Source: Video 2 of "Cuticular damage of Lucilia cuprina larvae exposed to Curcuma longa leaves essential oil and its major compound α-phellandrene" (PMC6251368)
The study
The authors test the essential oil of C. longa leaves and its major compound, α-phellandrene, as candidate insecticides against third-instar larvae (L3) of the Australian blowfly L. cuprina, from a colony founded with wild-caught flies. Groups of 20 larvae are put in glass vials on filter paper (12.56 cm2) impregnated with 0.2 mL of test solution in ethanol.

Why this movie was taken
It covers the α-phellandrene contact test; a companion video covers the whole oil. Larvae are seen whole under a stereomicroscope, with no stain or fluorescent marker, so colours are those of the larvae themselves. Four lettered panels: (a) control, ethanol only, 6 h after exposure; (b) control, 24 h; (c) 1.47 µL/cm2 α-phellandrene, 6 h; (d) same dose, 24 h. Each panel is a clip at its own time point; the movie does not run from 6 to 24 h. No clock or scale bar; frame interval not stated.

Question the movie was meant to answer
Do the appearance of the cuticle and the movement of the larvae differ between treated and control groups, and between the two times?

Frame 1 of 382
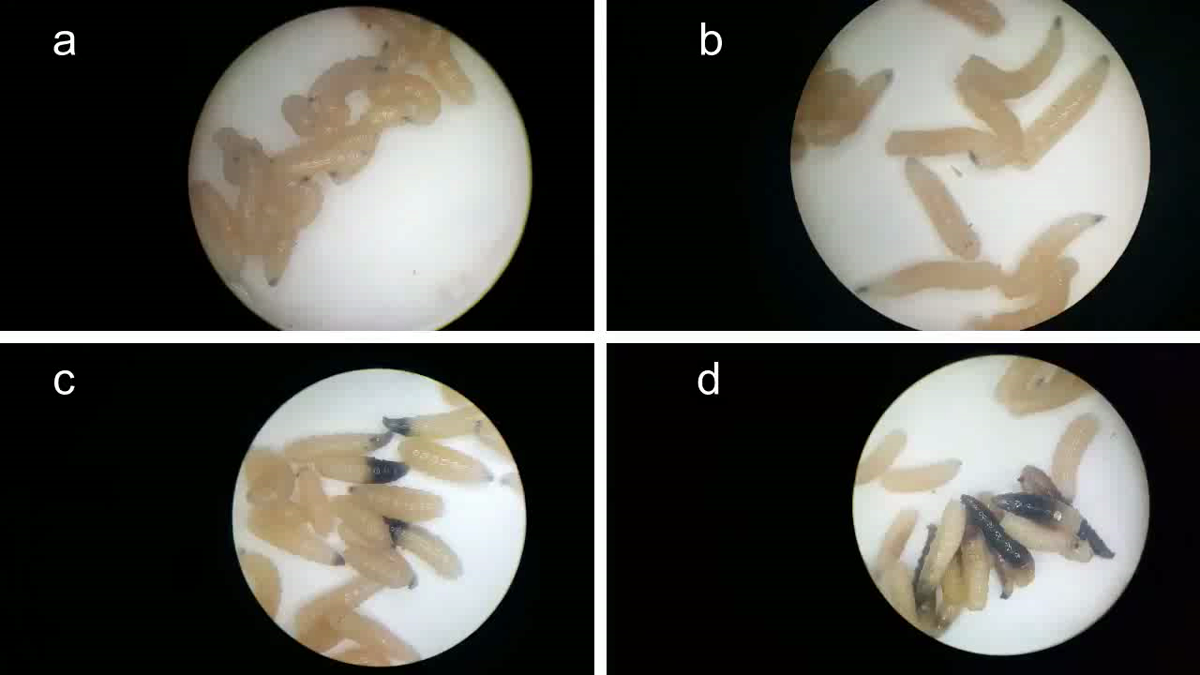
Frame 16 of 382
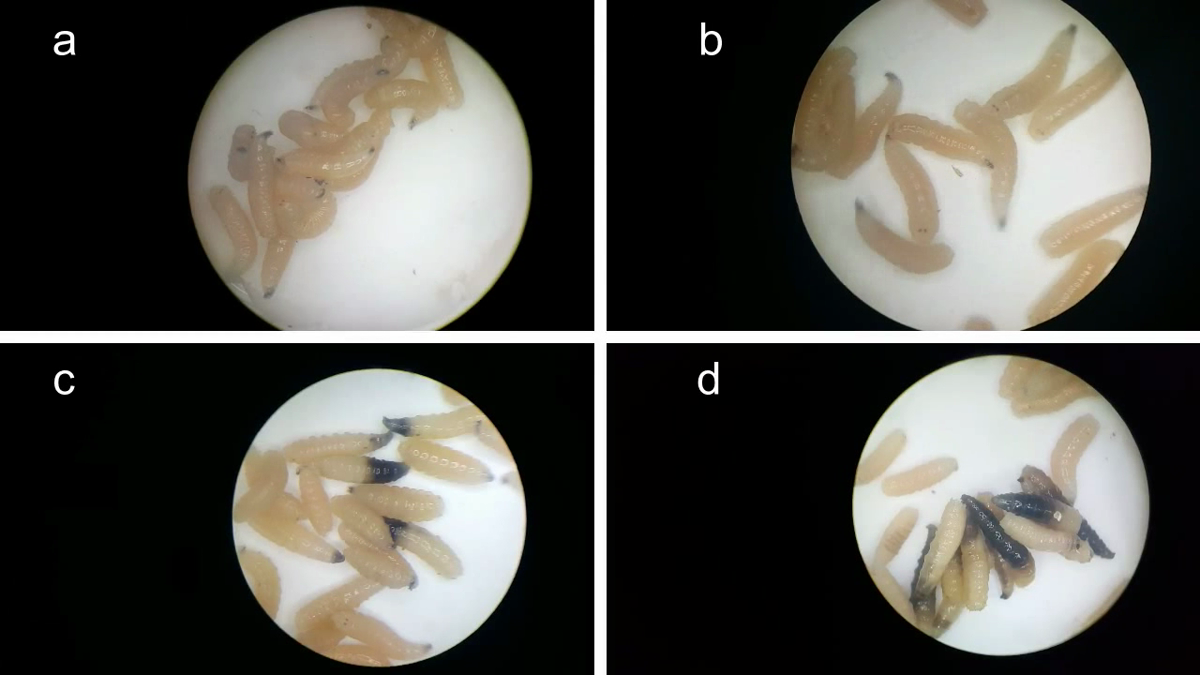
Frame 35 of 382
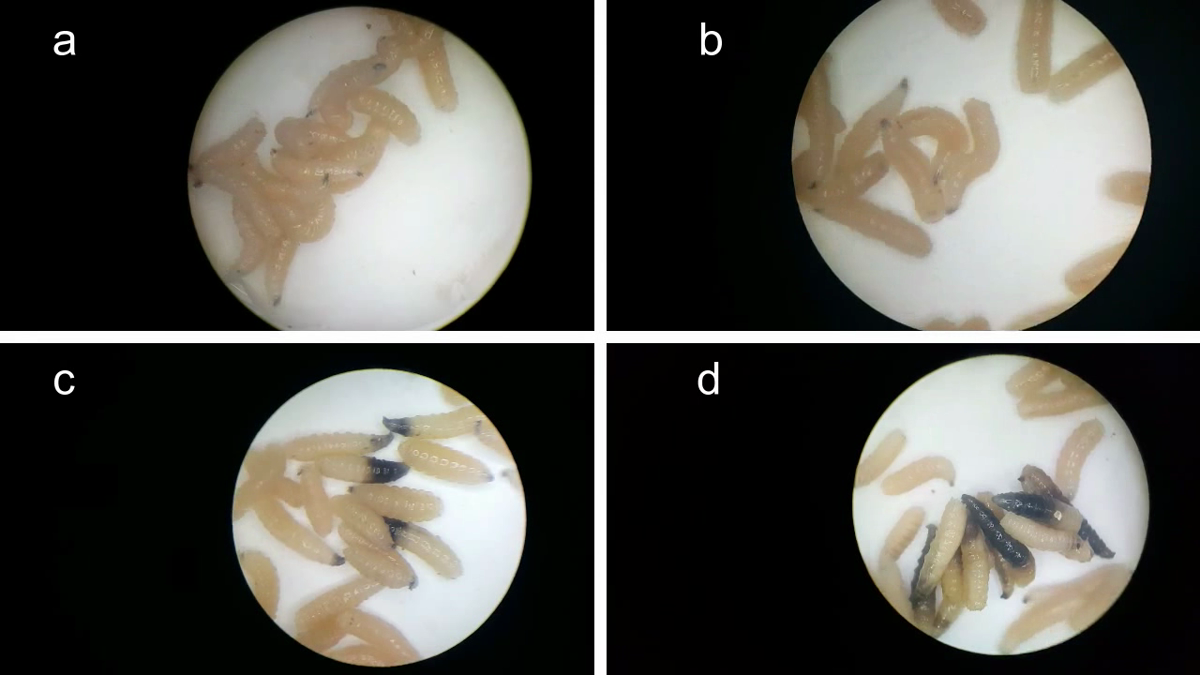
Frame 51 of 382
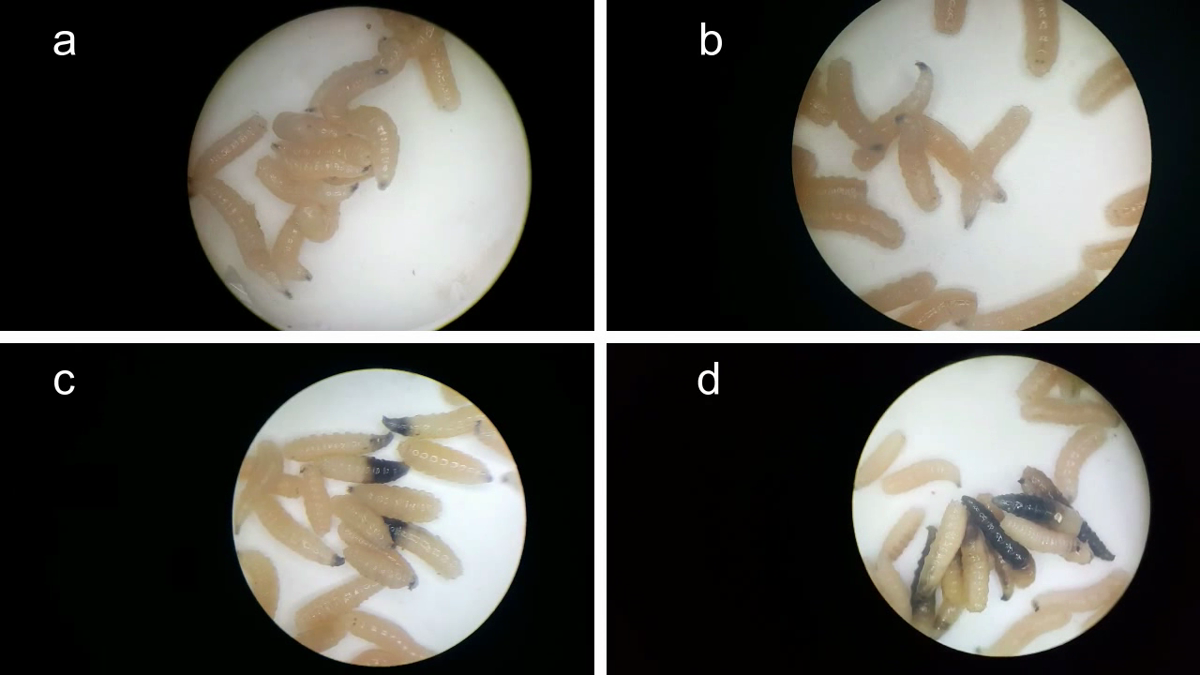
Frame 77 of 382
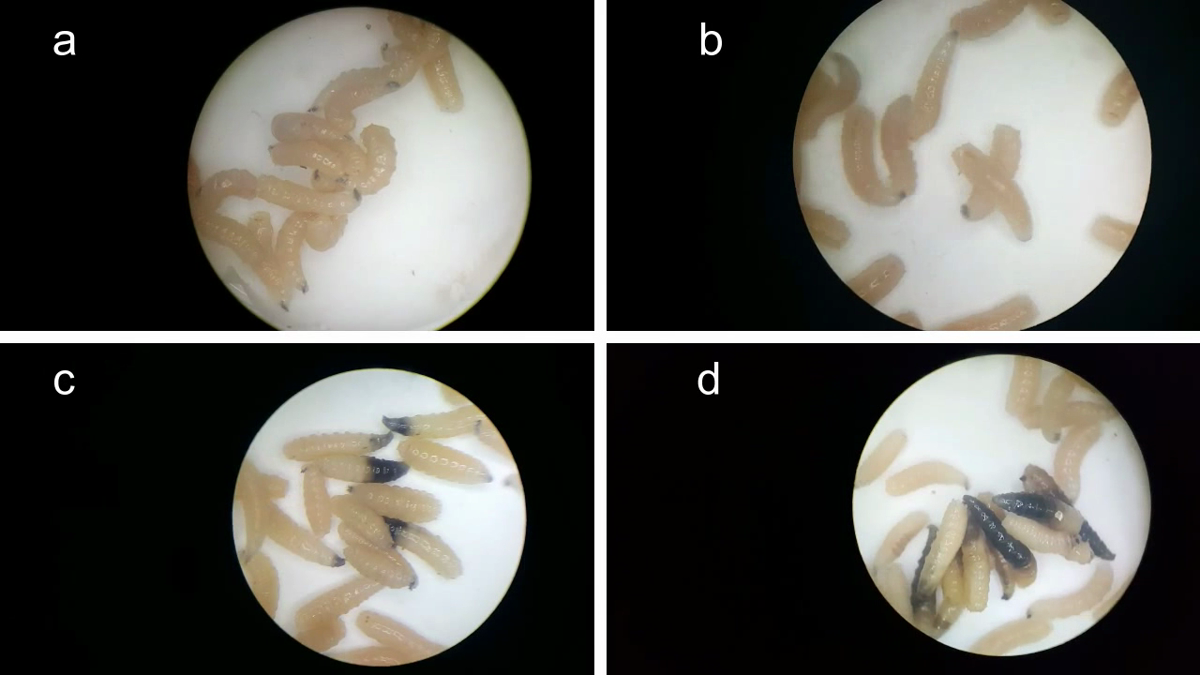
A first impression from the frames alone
Blackening occupies the head end with a sharp border and spares the rear. Seen: at 6 h black cuticle covers the tapered front of several larvae well beyond the mouth hooks. In the half-blackened animal it stops at a fairly sharp transverse edge, and the edge stays put through the clip. At 24 h some bodies are dark along most of their length, and one is still pale only at the blunt rear. Known: insect phenoloxidase makes melanin at injuries. Inference: a front-to-rear limit suggests local entry by mouth or front cuticle, regurgitated fluid on the head, or a regional difference in phenoloxidase or its substrate. Even whole-body contact, or entry only through the rear spiracles, would not readily give this pattern. The background predicts no polarity.

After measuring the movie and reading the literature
Poisoned maggots blacken from the front
Six hours after contact with a plant chemical or its parent oil, all six clearly blackened maggots on film were dark at the front and paler at the rear, a front-end colour change that the authors' caption for the chemical already mentions.

Three needed tests cannot be run on these movies: following one larva from 6 to 24 h, identifying the pigment, and comparing with larvae killed another way. The cause of the pattern is therefore untested.

What is seen is simple. At 6 h, 6 of 6 clearly blackened larvae are dark in front and paler behind: four exposed to alpha-phellandrene and two to the whole leaf oil. None is dark only at the rear. Most neighbours are not blackened. In the half-black larva that prompted the finding, brightness is 64 in front and 157 behind, with an edge at 0.45 of body length that stays within about 0.02 over the clip. Edges lie at different levels in other larvae, about 0.2 to 0.5 of visible length. The edge is steep on both measured paths in only 2 of 6; the others are graded or disagree between paths. A sharp border is thus a feature of individuals, not of the effect.

At 24 h the picture is mixed. Of seven dark bodies judged, three are front-dark with a pale rear, one has a front band behind a paler tip, two are dark almost throughout, and one is unclear; none is dark only at the rear.

Controls lack persistent black fronts. Their median largest dark patch is 15-94 pixels, against 696-2145 in treated panels. However, the 6 h control gave one transient 712-pixel patch from a shaded moving head, an earlier area measure failed to separate the groups, and both movies share one control set.

The best reading is darkening of tissue or body fluid in the front of dead or dying larvae, extending rearwards by differing amounts. That it is melanin made by phenoloxidase is an inference: that enzyme is known from injured Drosophila, and insect blackening can also involve iron-phenol complexes. Local entry at the front and regional sensitivity after whole-body exposure remain about equally good. The paler tip weakens simple entry at the mouth, although thin tissue could explain it. A fluid film on the head fits poorly. A body fold setting the border rests on one ring in a larva that is not blackened.

The source caption already directs the viewer to the anterior colour change at 6 h and the stronger darkening of dead larvae at 24 h. The nearest other paper opened reports progressive darkening in a second blowfly with the same compounds, without polarity in its text. What remains is a minor description: border positions in a few larvae, and the same polarity with the whole oil.

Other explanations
These overlap, so the figures do not add to one.
1. Entry by mouth, front cuticle or front spiracles with local damage (about 35%). For: polarity in 6 of 6. Against: tip often paler than behind; one oil body at 24 h has a dark band behind a pale tip. Route untested.
2. General blackening at death with regional differences in enzyme, substrate or oxygen, after whole-body exposure (about 35%). For: seen under both treatments. Against: several treated bodies stay cream or yellow at 24 h. Needs larvae killed by freezing; none filmed. The first reader's statement that whole-body contact would not readily give this pattern is too strong.
3. Regurgitated fluid on the head (about 5%). For: front location. Against: black around the visible width to mid-body in the half-black larva, with no visible stain on the paper.
4. A contracted fold that limits mixing and sets the edge (about 5%). For: one whole-oil larva has a mid-body ring near the level of its neighbour's border. Against: that larva is not blackened, no such ring is clear in the six blackened larvae, border levels vary, and only 2 of 6 edges are robustly steep.
5. Overlap, lighting or compression (under 3% for the main larva). For: transient shading gave a 712 px patch in one control frame. Against: dark fronts persist through the clip with continuous outlines.

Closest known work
Nearest: PMC6251368 itself (opened), which reports the anterior colour change. Left over: the border position and steepness in a few larvae, and the same polarity with whole oil.
PMC6657013 (opened): same oil and phellandrene dose on Cochliomyia macellaria; colour change at 6 h and progressive darkening; no polarity in text; its videos not viewed.
PMC6612029 (opened): Tagetes oil on L. cuprina; colour change and cuticle damage; no polarity in text.
PMC4595066 (passages): Drosophila crystal-cell prophenoloxidases contribute the bulk of haemolymph melanization after injury; no insecticide.
PMC6393531 (passages): ground black soldier fly larvae blacken partly through phenoloxidase and partly iron-phenol complexes.
PMC10514196 (passages): plant extract gives brownish-black misshapen fly pupae, not front-black larvae.

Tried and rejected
Profiles in a check were misplaced by display scaling, and in a check partly off-axis; redrawn in a check. Whole-panel dark fraction did not separate 6 h treated from 24 h control; replaced by dark-patch size, which has transient false patches in control a. Point-wise temporal SD did not separate immobile from moving larvae: black fronts 5.5-8.1, moving larvae 8.0-11.2 in panel c; in panel d a blank point gave 23.7. 'A sharp edge in every larva' rejected: 2 of 6 robust. 'Always darkest from the very tip' rejected. All ten searches were used; none returned a paper whose title or opening describes a sharp front border in poisoned fly larvae, within open-access text only.

